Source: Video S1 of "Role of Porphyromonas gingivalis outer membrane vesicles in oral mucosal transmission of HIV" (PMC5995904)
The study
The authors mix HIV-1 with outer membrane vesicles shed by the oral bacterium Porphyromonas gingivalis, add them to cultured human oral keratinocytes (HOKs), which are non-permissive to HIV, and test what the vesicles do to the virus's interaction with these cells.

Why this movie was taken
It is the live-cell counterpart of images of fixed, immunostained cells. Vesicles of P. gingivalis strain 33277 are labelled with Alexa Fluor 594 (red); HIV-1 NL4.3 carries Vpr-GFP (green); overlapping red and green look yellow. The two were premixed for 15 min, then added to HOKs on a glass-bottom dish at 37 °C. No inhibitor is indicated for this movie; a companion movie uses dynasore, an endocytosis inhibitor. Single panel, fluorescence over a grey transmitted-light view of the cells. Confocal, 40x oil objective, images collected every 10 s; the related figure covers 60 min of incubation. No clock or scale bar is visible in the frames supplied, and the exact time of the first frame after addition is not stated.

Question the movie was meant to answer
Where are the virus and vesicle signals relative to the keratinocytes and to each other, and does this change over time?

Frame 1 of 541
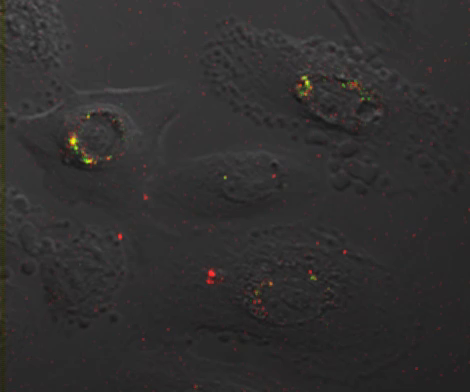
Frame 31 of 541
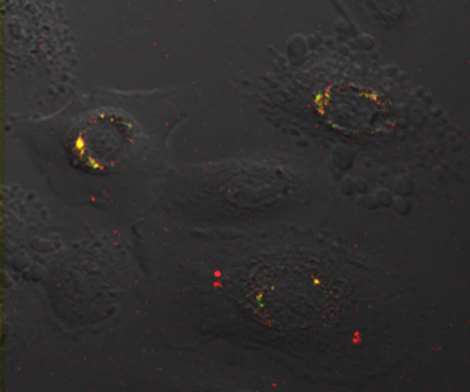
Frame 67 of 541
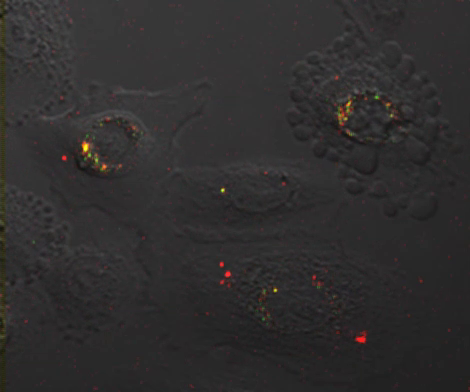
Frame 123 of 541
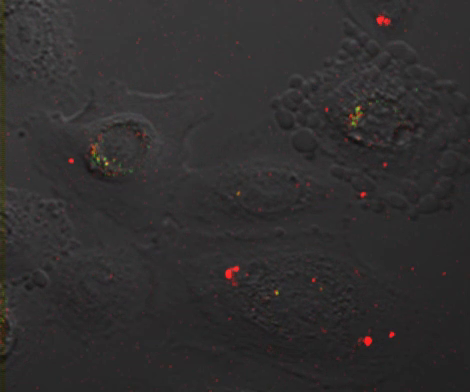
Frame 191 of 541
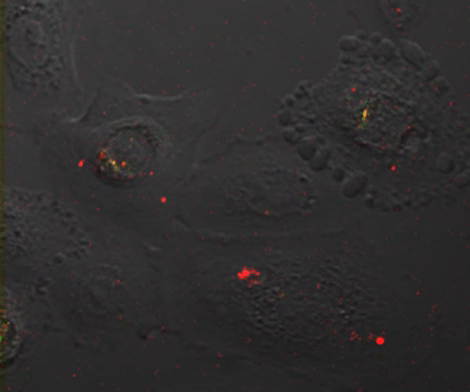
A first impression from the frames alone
Vesicle aggregates outside the cells carry no obvious virus, while perinuclear puncta are often double-labelled. Seen: vesicle aggregates drift past or anchor for about 90 min (at 10 s per frame), and in the sampled frames essentially none shows clear Vpr-GFP, including the very large ones at frames 353-363 and 477-494. I also see no clear population of Vpr-GFP-only particles outside. Yet many puncta around the left and upper nuclei carry both labels at frame 1. This is unexpected if a 15 min premix simply coats vesicles with virus. Inference: cells may have preferentially taken up a small virus-bearing fraction before filming, or virus and vesicles may have entered separately and met in endosomes. Two less welcome readings are that bright vesicle label hides weak GFP in the merge, or that part of the perinuclear 'overlap' is broad-spectrum lysosomal autofluorescence that bleaches. Either would change how the movie answers its question.

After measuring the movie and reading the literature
Vesicle clumps outside cells show no virus
In 541 frames none of 4,362 detections of bacterial-vesicle clumps outside the cells showed measurable virus signal, whereas spots around the nuclei in 5 of 7 cells carried both colours; the movie cannot say whether those spots are virus taken in early or partly the cells' own glow.

The controls that would settle the cause (unlabelled live cells, virus alone, raw channels, premix alone) are not supplied, so the cause is untested. The observation itself is confirmed.

Outside the cells, 0 of 4,362 red detections were green over 541 frames, and no free green object was found, while the same detector found 2,542 green detections inside. The giant clumps at frames 357 and 479 show no excess green. Red does not hide green in this display, since bright yellow spots measure well, but virus below the display cut-off is possible. Aggregates in the dynasore movie are also green-free, and the fixed cell in Fig 2a shows similar red clumps outside.

Inside, 5 of 7 boxed cells had dual spots, and two had none in all 45 windows. After averaging, red peaks split into red-only and dual, with 2 of 719 between, and 0 of 300 green peaks lacked red. My first reading was that a nearly fixed ratio pointed to autofluorescence. A further test went against that: among 163 peaks, G/R varies beyond noise (SD 11.0 against 6.7) and the differences repeat between odd and even frames (r=0.46). The spot in the late-entering cell did not clearly fade in view, so it gives no support for bleaching by light. In the left cell, green fell faster than red. Unexposed keratinocytes in Fig 6a show no red or green spots, although they were fixed and imaged with other dyes.

I therefore lean, at about 45%, to real two-label material taken up before filming, with autofluorescence still at about 35%. Autofluorescence keeps support from the missing green-only class, similar fading in two cells, and one faint dual spot in the dynasore movie before aggregates appear. Separate entry and GFP spill are each near 10%. Preferential uptake of a virus-bearing fraction is compatible but never seen: no clump is watched entering a cell, and the premix was not imaged.

The paper says most complexes dissociate by 40 min. Averaged frames of this movie show no green-only class, and single-frame colours flip, so the movie does not itself demonstrate dissociation; faint freed virus could be missed. Fig 3 displays the green-free clumps without comment, and its time labels do not fit a constant 10 s step. The paper's DNA and infection assays were not tested here. Nearest pitfall paper opened: PMC10624656. New here are only the counts.

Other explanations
1. Bleaching autofluorescence (about 0.35). For: only two near-discrete classes (2 of 719 in the gap); no green-only peaks; similar decay in upper (97, 97) and lower (59, 64) cells, though the red mask follows green; dynasore spot. Against: G/R differs beyond noise, 2 of 7 cells lack spots, green falls faster in the left cell, Fig 6a shows none. The late edge cell, which I first took as support for light-dose bleaching, does not support it: its spot stays about level in view (frames 447 to 527: R 132 to 126, G 104 to 100, with a dip to 70 at 507), and it lies inside a tinted edge strip. 2. Separate entry, meeting in endosomes (about 0.10): fits variable ratios; against, no green-only peak and no virus visible with virus alone (Fig 6c; paper, data not shown). 3. GFP spill into red (about 0.10): fits absence of green-only; against, red and green mismatch within frames (middle spot, frame 4 R 147 G 13). 4. Bright red hiding green by display mixing: rejected; GFP below cut-off remains. 5. Dissociation as the paper reads it: not visible as a green-only class in averaged frames, but faint freed virus could be missed.

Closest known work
Nearest: PMC5995904 (opened), same experiment; it displays the clumps in Fig 3 but does not describe or count them. Left as new: the count that outside clumps are green-free (0 of 4,362) and that averaged frames hold no green-only class (0 of 300). PMC10624656 (opened in part): lipofuscin-like lysosomal autofluorescence misread as engulfed cargo and removable by light; brain tissue, not keratinocytes. PMC4405273 (opened in part): vesicles enter HOKs, no virus. PMC4760928 (opened in part): dynasore reduces vesicle entry, no HIV. PMC5344537 (opened in part): HIV held in endosomes of polarized tonsil, cervical and foreskin epithelial cells from 30 min, without bacterial vesicles. None found measures virus per vesicle outside versus inside; search covered titles and abstracts only.

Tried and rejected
A fixed red-green ratio as proof of autofluorescence: withdrawn after a check. Late edge cell as evidence for light-dose bleaching: withdrawn after a check. Splices or repeats: none, small jumps every 75 frames look like codec keyframes. Circular green mask replaced by fixed boxes. Three apparent outside green peaks in a check were the middle cell's spot, missing from that call's boxes. Single-frame colour: one spot flips red, yellow, green. Red in cell boxes is contaminated by nearby aggregates (left and lower cells), so those red curves were not used. Anchored clumps as a bleaching control: unusable, still growing and saturated.

